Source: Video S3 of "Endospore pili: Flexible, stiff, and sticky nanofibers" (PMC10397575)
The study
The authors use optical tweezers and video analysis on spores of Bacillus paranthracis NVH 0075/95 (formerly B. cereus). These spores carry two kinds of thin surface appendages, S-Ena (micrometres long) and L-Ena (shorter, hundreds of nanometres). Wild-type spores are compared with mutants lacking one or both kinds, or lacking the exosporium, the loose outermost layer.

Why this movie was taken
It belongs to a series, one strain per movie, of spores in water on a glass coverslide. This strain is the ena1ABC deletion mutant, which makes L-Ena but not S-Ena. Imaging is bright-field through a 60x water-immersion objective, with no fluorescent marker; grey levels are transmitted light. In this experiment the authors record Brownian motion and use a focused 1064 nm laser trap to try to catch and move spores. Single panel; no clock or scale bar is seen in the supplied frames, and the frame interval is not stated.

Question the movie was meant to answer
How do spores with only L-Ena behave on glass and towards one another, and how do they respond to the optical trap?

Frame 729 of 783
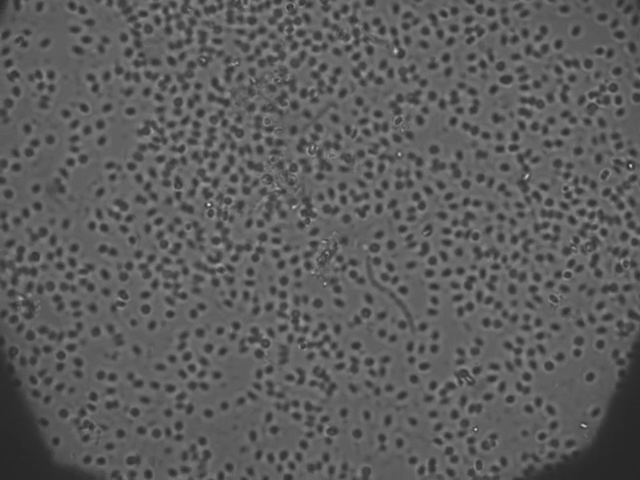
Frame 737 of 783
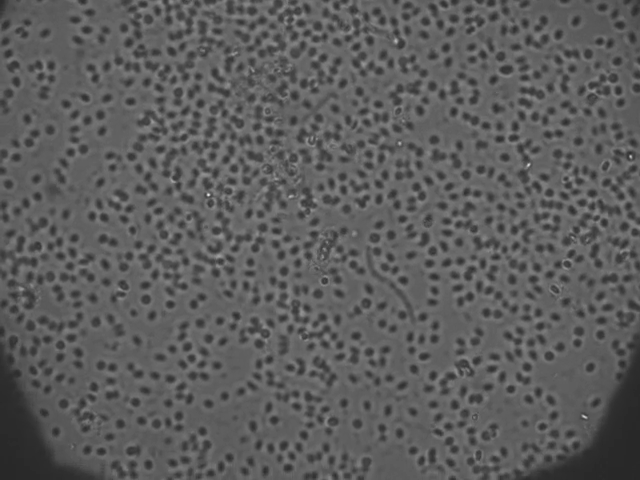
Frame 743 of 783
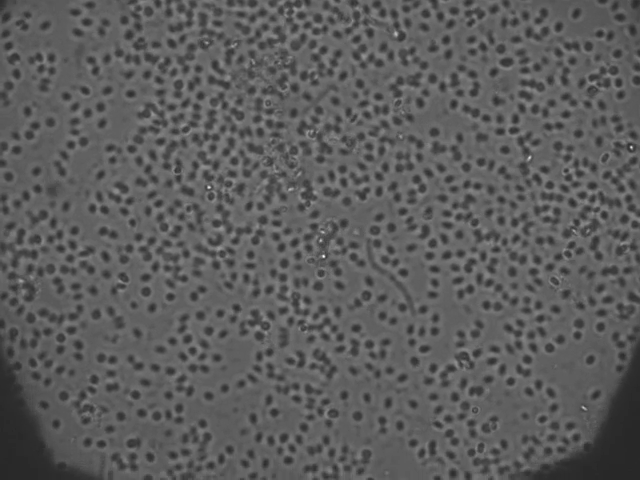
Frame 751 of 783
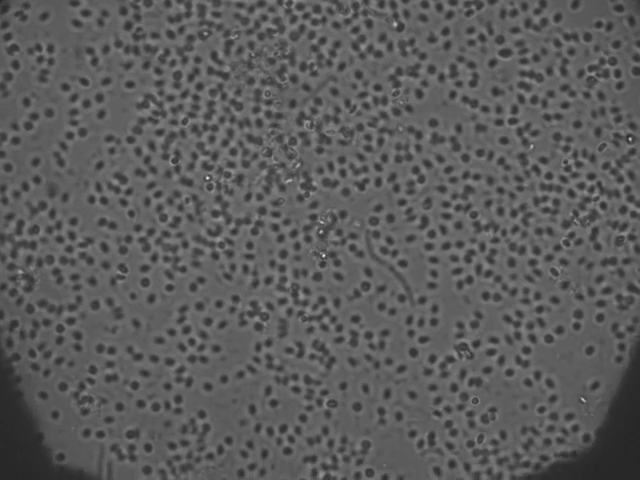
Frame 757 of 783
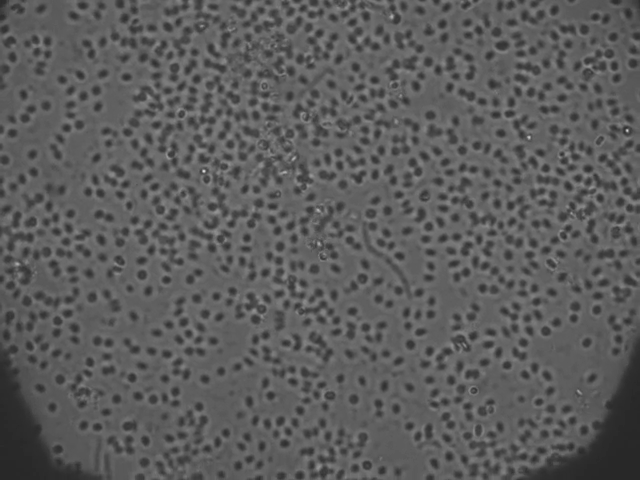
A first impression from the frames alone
Several cluster members reorient together, and a tip spore lags, as the trap acts on the cluster. Seen: a chain of dark-centred rings turns into several bright points (frames 737-751). At frame 737 the tip spore, more than two spore lengths from the focus, covers less than half the layer's motion. Most other members still travel with the layer, and one ringed spore is finally left behind at the focus. Inference: changes beyond the trap's usual reach could be passed on by contact or short L-Ena links, making this the best place in the movie to look for spore-to-spore coupling. Direct optical pull and piled, freely rolling spores are strong alternatives.

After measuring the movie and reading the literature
Laser-held spore shifts one loose spore pile
In one small loose pile, four of six tracked spores shifted together toward a laser tweezer while eight spores stuck to the glass stayed put, but such joint shifts were rare in this strain and the movie does not show that its short surface fibres link the spores.

What this movie cannot settle comes first. There is no laser-off run, no matched pile of the double mutant, no depth information, and half the frames were available. The strain comparison that could be run does not favour L-Ena as a link.

Most spores here are stuck to the glass and travel with the stage. Beside the curved filament lies one small pile of looser spores. The first reader's description of it holds. Between frames 739 and 741 a row of rings becomes bright points, one of which stays at the laser focus while the layer moves on. The tip spore, about 24 px from the focus, covers only a quarter of the layer's motion between 729 and 737. A ringed spore is finally left at the focus; which one is unclear.

The more telling moment is earlier. Aligned to its glass-bound neighbours, the pile was quiet from 595 to 691 although the stage moved. As a spore entered the trap at 695-697, four of six tracked members, 23-58 px away, shifted 2.5-4.8 px toward it. Two members hardly moved, and eight of eight glass-bound spores moved 0.25 px or less. Later the tip was displaced the other way. The pile stayed rearranged afterwards (0.59 similarity, flat layer 0.97 or more).

An automatic count finds this event and only one other in 326 frame pairs, both in this pile, and none in four control areas. So the effect is real and tied to the trap, but rare. Wild type gives 23 of 313 pairs, with at most one in any control area. The bald strain gives 23 of 315, but 10-20 in its control areas, so most of that is background. General stirring around the trap reaches equally far in all three.

The likeliest reading is that motion passes through touching or weakly joined spores, since near and far members moved by similar amounts. That mechanism is inferred. Light pressure on spores above or below focus, and flow, are not excluded.

The source paper says that these spores make no long-range connections and aggregate little; two events in 326 pairs fit that. It shows trap-pulled aggregates only for strains with S-Ena, and describes radiation pressure on piled bald spores. Later work is cited as giving L-Ena a role in close-range aggregation. What is left as new is a description of one pile. A full-rate sweep over matched piles of the double mutant, with the laser blocked as control, would decide the matter.

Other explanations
1. Direct optical action (about 22%). For: the light cone is wide above and below focus, and the paper reports radiation pressure on piled bald spores; likely contributes within about 10-15 px. Against as sole cause: similar shifts at 23 and 58 px in one step.
2. Flow or heating around the trap or held spore (about 14%). For: would move loose but not stuck spores; the bald and WT movies show stirring to about 50 px. Against: no fall-off with distance at 695-697. Few independent loose spores lay equally close, so not excluded.
3. Free rolling, Brownian motion or stage drag (about 6%). For: the bald movie shows many coherent shifts away from the trap, so loose spores can do this unaided. Against: here the members were quiet over 595-691 with the stage moving, and control areas gave 0 of 326 each.
4. Codec, focus or registration artefact (about 3%). For: cluster residuals are slightly raised at 12-frame spacing. Against: no such cycle in the wider field and still glass controls in the same frames.

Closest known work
PMC10397575 (opened), the nearest: trap-pulled WT aggregates and pearl strings, and radiation pressure on piled bald spores. Left as new: only the member-level description of one S-L+ pile.
PMC12628813 (passages opened): summarises that S-Enas act at longer range and L-Enas in closer-range aggregation. Same idea as the suggested short link; no trap.
PMC12921279 (passages opened): cites Enas in aggregation; no trap.
PMC11362473 (L-ENA as spore aggregation factor): not in the open collection, known by title only.
Searches on trap orientation and collective drag gave no match by title or abstract; those papers were not opened.

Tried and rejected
Codec cycle as cause of the jumps at 741 and 753. Stage drag. Full elastic return: tip ends about 5 px from its start, pile stays rearranged (0.59). Snap-back of a bright member at 753: identity cannot be followed. L-Ena-specific reach: activity at 32-40 px relative to far is 1.36 main, 1.25 bald, 1.34 WT; for bright loose spores 1.28, 1.44, 1.39. First coherent-shift run started one pair late and missed its positive control; replaced by checks. One ring track in a check locked on a neighbouring dark spot; not used.

